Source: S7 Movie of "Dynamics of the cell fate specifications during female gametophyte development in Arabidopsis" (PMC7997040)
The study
The authors film living Arabidopsis thaliana ovules cultured in vitro, using spinning-disk confocal microscopy, to follow nuclei, cell formation and cell-type-specific gene expression in the female gametophyte, which lies inside the maternal tissue of the ovule.

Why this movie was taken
It compares several cell-type markers in one ovule (Col-0 background, not described as mutant). Cyan: EC1.1pro::SP-mTurquoise2-CTPP, egg cell marker with a vacuolar sorting signal. Green: DD1pro::ermTFP1, antipodal cell marker in the endoplasmic reticulum. Magenta is shared by MYB98pro::mRuby3-LTI6b, synergid marker at the plasma membrane, and AKVpro::H2B-mScarlet-I, which labels nuclei, including those of surrounding maternal cells. Single panel; printed labels are AC (antipodal cells), EC (egg cell) and SY (synergid cell). From these labels, the chalazal end is probably up and the micropylar end down. One image per 10 min; the clock (h:min) runs from −10:50 to 13:50, with zero at the third mitosis according to the figure legend. Some frames are repeats. Scale bar 20 µm.

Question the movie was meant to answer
When and where does each cell-type marker appear, and how does this relate in time to nuclear movements and changes in cell shape?

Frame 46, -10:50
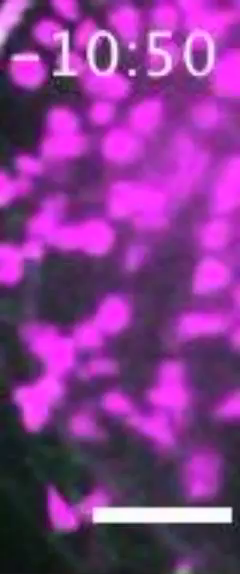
The Arabidopsis female gametophyte develops as a coenocyte enclosed in maternal ovule tissue: one haploid cell whose nuclei divide three times without cytokinesis. It normally reaches eight nuclei, then cellularizes into two synergids and an egg cell at the micropylar end, a central cell, and three chalazal antipodals. Nuclear position along this axis is thought to help assign fate, and the ovule probes when each identity appears as nuclei move and cells take shape. EC1.1 reports egg cell identity, DD1 antipodal identity and MYB98 synergid identity; histone H2B tracks the nuclei.

Almost eleven hours before clock zero, which the legend sets at the third mitosis, the gametophyte should still be an uncellularized syncytium with at most four nuclei. The frame fits an unspecified state: neither the vacuole-targeted EC1.1 reporter nor the ER-bound DD1 reporter marks any distinct cell, and the faint haze toward the micropyle is probably background. H2B instead fills many compact nuclei, most of them maternal, crowded around darker, nucleus-poor space that may include the gametophyte's vacuole. I cannot say which nuclei are gametophytic. No membrane outline suggests MYB98 activity, although it shares a channel with H2B, so weak synergid signal could be hidden.

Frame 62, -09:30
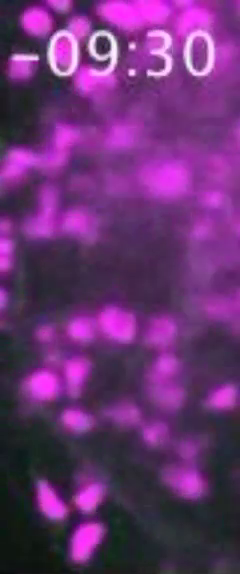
The gametophyte still shows no detectable egg or antipodal identity: neither EC1.1 nor DD1 marks a distinct cell, and no membrane outline indicates MYB98 activity. That fits a syncytium well before its third mitosis, when fate reporters would not be expected yet.

What changes is mostly which tissue is sampled. Chalazal-side nuclei fade into haze, the nucleus-poor region across the middle looks broader, and nuclei toward the micropyle now ring a second dark space. A third compact nucleus emerges gradually beside two that persist, so it probably moved into focus rather than arising by division. Growth or slow rotation of the cultured ovule, or focal drift, could explain these coordinated shifts.

The dark spaces could be vacuole-rich gametophyte, which in Arabidopsis has a large central vacuole by the four-nucleate stage, but vacuolated maternal cells would look similar. I see no convincing mitotic figure and still cannot identify the gametophytic nuclei.

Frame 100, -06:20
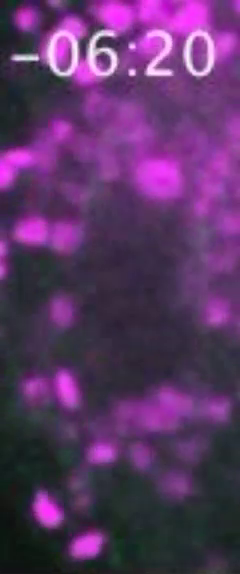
The gametophyte is elongating its nuclear layout along the chalazal–micropylar axis while still a syncytium. At -09:30 one large nucleus borders the micropylar edge of the central dark space, with a dimmer one beside it; from about -09:10 they form a joined, elongated body that travels toward the micropyle, most clearly after -08:30, and opens into two large, round nuclei by -07:40. A similar body stays near the chalazal edge, elongated until about -07:10 and then round. Neighbouring maternal nuclei along the flank shift much less, so this is not simply ovule drift. The dark space lengthens behind the travelling pair, as expected if a central vacuole is enlarging between the two poles.

I can now revise my earlier caution: these are probably gametophytic nuclei, larger than most of their neighbours, with an H2B-poor centre that is likely a nucleolus. Two micropylar nuclei plus one or two overlapping chalazal ones fits the four-nucleate stage. Joined bodies at both poles could be sister nuclei not long after the second mitosis, but I see no condensed figure. Vacuole expansion may push the pair, or the cytoskeleton may pull it; H2B alone cannot separate these. By -06:20 the pair blurs among maternal nuclei, probably through defocus. EC1.1, DD1 and MYB98 remain undetected, so this positioning precedes visible fate expression.

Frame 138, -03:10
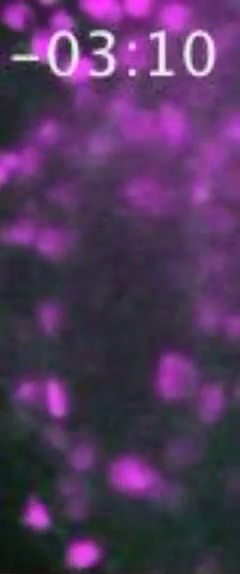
The gametophyte, probably still four-nucleate, now spaces its two micropylar nuclei apart along its axis before the third mitosis. One large, round nucleus resolves from the blurred cluster by -05:50, then from about -04:50 drifts back toward the chalaza along the flank. A second, at first dim and small, becomes distinct at the micropylar end and is large and bright by -03:10. Its late brightening may be refocusing; I see no mitotic figure. These are probably the pair lost at -06:20, although the second could be a different nucleus coming into focus.

The H2B-poor space extends between them toward the micropyle, so vacuole growth or cell expansion may be parting them, or cytoskeletal transport may be placing them. In this syncytium, such spacing could set where their daughters will lie and so bias their fates. The chalazal nucleus fades without clearly dividing, probably leaving focus. EC1.1, DD1 and MYB98 remain undetected.

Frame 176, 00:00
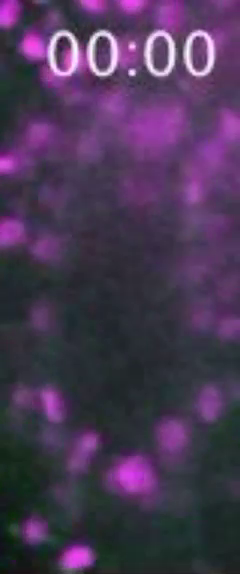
The syncytial gametophyte passes through its third mitosis about two hours before clock zero, and distant nuclei divide together. At -02:10 the nucleus on the micropylar flank and the one at the chalazal edge, far apart along the vacuole-like space, both become compact and intensely H2B-bright, as condensed chromatin would. By -02:00 each has become two separate chromatin masses, about 8 µm apart at the flank and 6 µm at the chalazal end, split roughly along the gametophyte's long axis; both sets then dim as chromatin decondenses or leaves focus. This synchrony suggests a shared cytoplasmic cell-cycle signal and supports calling both gametophytic. Clock zero may therefore be offset for this ovule or mark a later step.

The two flank daughters then take different paths. The micropylar one moves only about 5 µm and settles on its own flank. Its chalazal sister travels about 16 µm across the micropylar end and by 00:00 lies beside the opposite flank, merging with a persistent nucleus there. Cytoskeletal transport could drive this; a polar nucleus would suit the sister's path, but nothing reports its fate. The large micropylar-end nucleus changes shape, but I cannot tell whether it divided. EC1.1, DD1 and MYB98 remain undetected, so this repositioning precedes visible fate expression.

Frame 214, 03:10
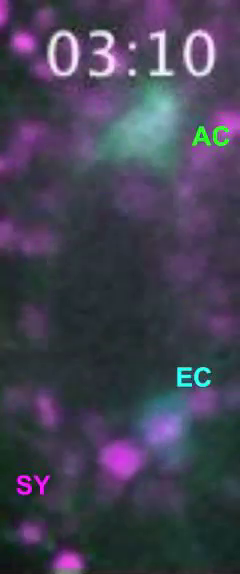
The gametophyte now resolves into distinct fates: egg identity appears at its micropylar end and antipodal identity at its chalazal end essentially together. A faint EC1.1 halo forms around one micropylar flank nucleus by 01:20–01:30, then strengthens through 03:10. DD1 begins to rise over the same stretch, from about 01:10, and grows faster, making a broad chalazal patch by 02:40. Because mTurquoise2 and mTFP1 overlap spectrally, their mixed hues do not show mixed identity.

The larger, brighter nucleus beside the egg nucleus stays EC1.1-negative and edges chalazally. Such sharp confinement suggests cellularization has begun or finished, since a shared cytoplasm should let mRNA and reporter spread, although no wall or membrane is visible. In Arabidopsis, walls normally form right after the third division [PMC3778002], and that division was seen more than three hours earlier. The EC1.1-negative neighbour could be a synergid or polar nucleus. MYB98 gives no convincing membrane outline despite the SY label.

The egg nucleus traces back to the micropylar daughter of the flank division and already held its flank position at 00:00, so positioning precedes detectable EC1.1. Fluorophore maturation delays the signal, so the promoters probably switched on earlier.

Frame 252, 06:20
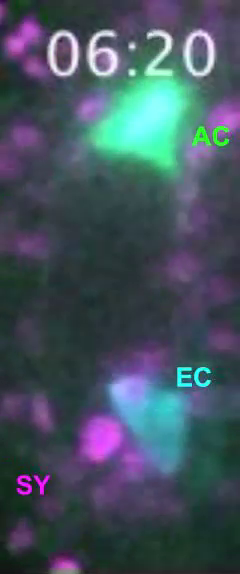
The egg cell is polarizing: its nucleus shifts to the chalazal side while EC1.1 reporter fills the micropylar part. By 04:10 the H2B nucleus already sits at that edge, and by 06:20 a sharp wedge tapers toward the micropyle. Because mTurquoise2 carries a vacuolar sorting signal, this is probably a growing vacuole, which could displace the nucleus, although cytoskeletal positioning is also possible. Mature Arabidopsis egg cells have this arrangement. DD1 brightens steadily and keeps a crisp border against the central space. Both sharp borders strengthen the case for cellularization.

The central cell brings its polar nuclei together meanwhile. A nucleus just micropylar to the antipodal domain at 03:20 slides down the flank of the central space, smears between frames at 04:30–04:50, and by 05:00 lies against the chalazal side of the egg nucleus: about 24 µm in 100 minutes. This is most likely the chalazal polar nucleus. A second, dimmer lobe lies beside it from about 05:50, probably its micropylar partner; fusion is not resolved.

The bright EC1.1-negative nucleus now lies micropylar to the egg nucleus and looks larger, favouring a synergid over a polar nucleus. MYB98 still gives no clear membrane outline, but diffuse signal at the micropylar tip begins to rise from about 05:30, possibly the first MYB98 reporter.

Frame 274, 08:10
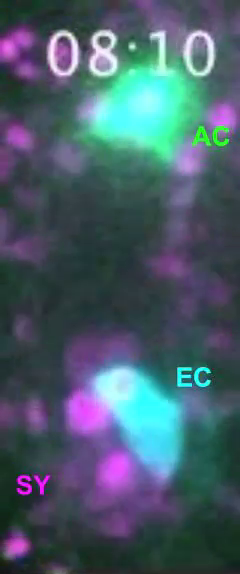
The egg cell now intensifies its own programme: EC1.1 reporter rises gradually at first, then steeply after about 07:10, and its chalazal end swells into a rounded dome around the nucleus. The micropylar part stays brightly filled, as expected for vacuolar delivery, while signal around the nucleus probably includes newly made reporter still passing through the ER. A darker spot within the nucleus is probably the nucleolus.

The bright EC1.1-negative nucleus stays put until about 06:50, then moves roughly 6 µm chalazally and by 07:30–08:00 sits beside the egg nucleus. A smaller nucleus becomes distinct on its micropylar side from about 07:00 and brightens, probably coming into focus, since no mitosis is visible. The broad H2B haze chalazal to the egg has two lobes, as two polar nuclei lying side by side would. With both polar nuclei probably there, the migrating nucleus and the newcomer are best read as the two synergid nuclei.

MYB98 is now probably reporting: diffuse signal at the micropylar tip, outside any distinct nucleus, rises steadily between 06:20 and 08:10, to more than four times its earlier excess over background, though no membrane outline confirms it. The antipodal domain keeps strong DD1.

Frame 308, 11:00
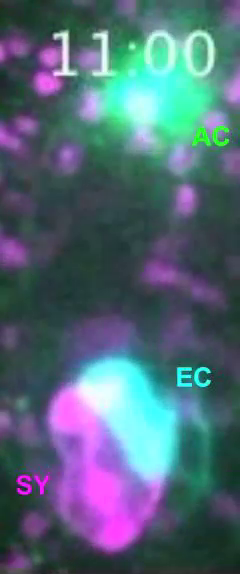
The synergids now declare their identity unmistakably, hours after the egg and antipodal reporters appeared. MYB98-driven LTI6b, already rising as diffuse signal at the micropylar tip, concentrates there as a bright cap by 09:00. A line between the two EC1.1-negative nuclei sharpens from about 08:50, and by 09:40–11:00 membrane outlines enclose both nuclei beside the egg. This is the clearest evidence yet of separate cells here, with the inner line probably the border between the two synergids. The lag need not mean a late promoter: other work places MYB98 onset during cellularization [PMC10200956], and in another ovule from this study nuclear GFP–MYB98 is visible about an hour after the third mitosis. Slow mRuby3 maturation, build-up of a membrane reporter and H2B in the same channel probably exaggerate the delay.

The nucleus beside the egg nucleus lies within this outline, confirming it as a synergid nucleus. The dark space micropylar to it is probably a vacuole. The bright tip suits a developing filiform apparatus, the membrane-rich infolding that MYB98 is known to promote.

The egg keeps accumulating EC1.1 reporter and broadens, masking its nucleolus. The two lobes chalazal to it no longer resolve after about 09:40, so the polar nuclei may be overlapping or fusing. DD1 stays chalazal, but its sharp edge softens after 09:30, through reshaping or defocus.

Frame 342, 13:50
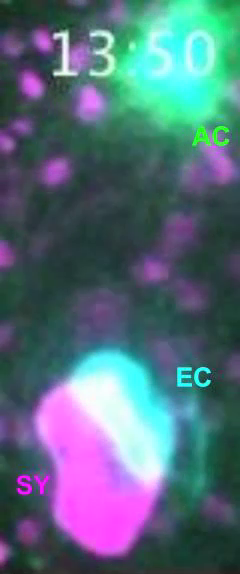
The synergids now consolidate their reporter: MYB98-driven LTI6b rises steadily until the outlines seen at 11:00 merge into one bright body. By 13:50 it masks both nuclei, the inner border and the dark, probably vacuolar spaces. Membrane above and below focus, reporter in internal membranes and display saturation probably fill the interior, so the apparent broadening overstates growth.

The egg cell keeps its domed shape and strong EC1.1. Its synergid-facing side gains MYB98 signal, most likely because synergid membrane overlaps it in depth; the EC1.1-only outer margin argues against mixed identity.

The antipodal domain retains DD1 but shifts chalazally and sideways, about 3 µm each way and mostly after 12:00, while the egg barely moves. The gametophyte may be elongating or the ovule bending. H2B nuclei overlapping this domain separate from it by about 12:50, suggesting that they are DD1-negative neighbours, probably maternal.

A faint H2B nucleus persists chalazal to the egg, probably in the central cell, now as one body; it could be the fused polar nucleus, but fusion itself is not resolved. Visible fate expression thus follows nuclear positioning. The synergid reporter was the last to be detected, although this membrane reporter probably lags the MYB98 promoter.

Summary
The female gametophyte builds distinct cells from a syncytium by placing its nuclei before visibly expressing fate markers. From −10:50 to −03:10, EC1.1, DD1 and MYB98 are undetected. Probable gametophytic nuclei travel toward the micropyle by −06:20 as the H2B-poor, probably vacuolar space lengthens, then space apart. Two distant nuclei condense together at −02:10 and both split by −02:00, most likely the third mitosis, two hours ahead of clock zero. Of the flank daughters, one settles as the later egg nucleus and its sister crosses about 16 µm to the opposite flank.

DD1 at the chalazal end and EC1.1 around the micropylar flank nucleus begin to rise together, between 01:10 and 01:30. Their confinement suggests cellularization by then. A probable chalazal polar nucleus travels about 24 µm between 03:20 and 05:00 to reach the egg. From 04:10 the egg nucleus lies chalazally while vacuole-targeted reporter fills the micropylar part, and by 08:10 the cell is domed. A synergid nucleus moves beside the egg nucleus between 06:50 and 07:30–08:00. Diffuse signal at the micropylar tip, probably MYB98-driven LTI6b, rises from about 05:30, outlines both synergids by 09:40–11:00 and saturates them by 13:50. Polar fusion is unresolved.

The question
The movie answers this partly. It clearly shows where each marker appears and the order of detection: EC1.1 in the micropylar egg cell and DD1 in the chalazal antipodal domain, effectively together (01:10–03:10), then MYB98 in the synergids (diffuse from about 05:30, outlines by 09:40–11:00). Nuclear positioning comes first: the egg nucleus is in place by 00:00, before its reporter. Egg polarization (04:10–08:10) follows EC1.1 onset. Synergid nuclear movement (06:50–08:00) precedes clear MYB98 outlines but not the diffuse signal. The late synergid signal should not be read as late fate: in another ovule from this study GFP–MYB98 shows about an hour after the third mitosis. The cellularization frame is not visible, because no membrane marker covers all cells. Fluorophore maturation, and H2B sharing MYB98's channel, blur true promoter onset. One ovule shows timing, not causation.

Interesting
First, a probable synergid nucleus moves about 6 µm chalazally beside the egg nucleus before clear MYB98 outlines appear. This could be part of synergid polarization. I am fairly sure of the movement, less of its cause; a separately coloured nuclear marker with actin or microtubule inhibitors could test it.

Second, the nuclei chalazal to the egg stay dimmer than the synergid nuclei: two lobes from about 05:50, one unresolved body after about 09:40. Polar nuclei also look dimmer than the brighter synergid nucleus in another ovule from this study with a different H2B marker, so defocus alone is less likely. Looser chromatin is possible; my confidence is low to moderate. The change from two lobes to one could be fusion or overlap. Three-dimensional imaging with a central-cell marker and a DNA dye would help.

Third, the DD1 domain shifts about 3 µm chalazally and sideways after 12:00, while the egg keeps its micropylar position. The shift is clear, but late central-cell expansion is only one explanation; ovule bending is another. Plasma-membrane markers for gametophyte and integuments, tracked in three dimensions, could separate them, with ovules fixed directly from pistils checking for culture effects.

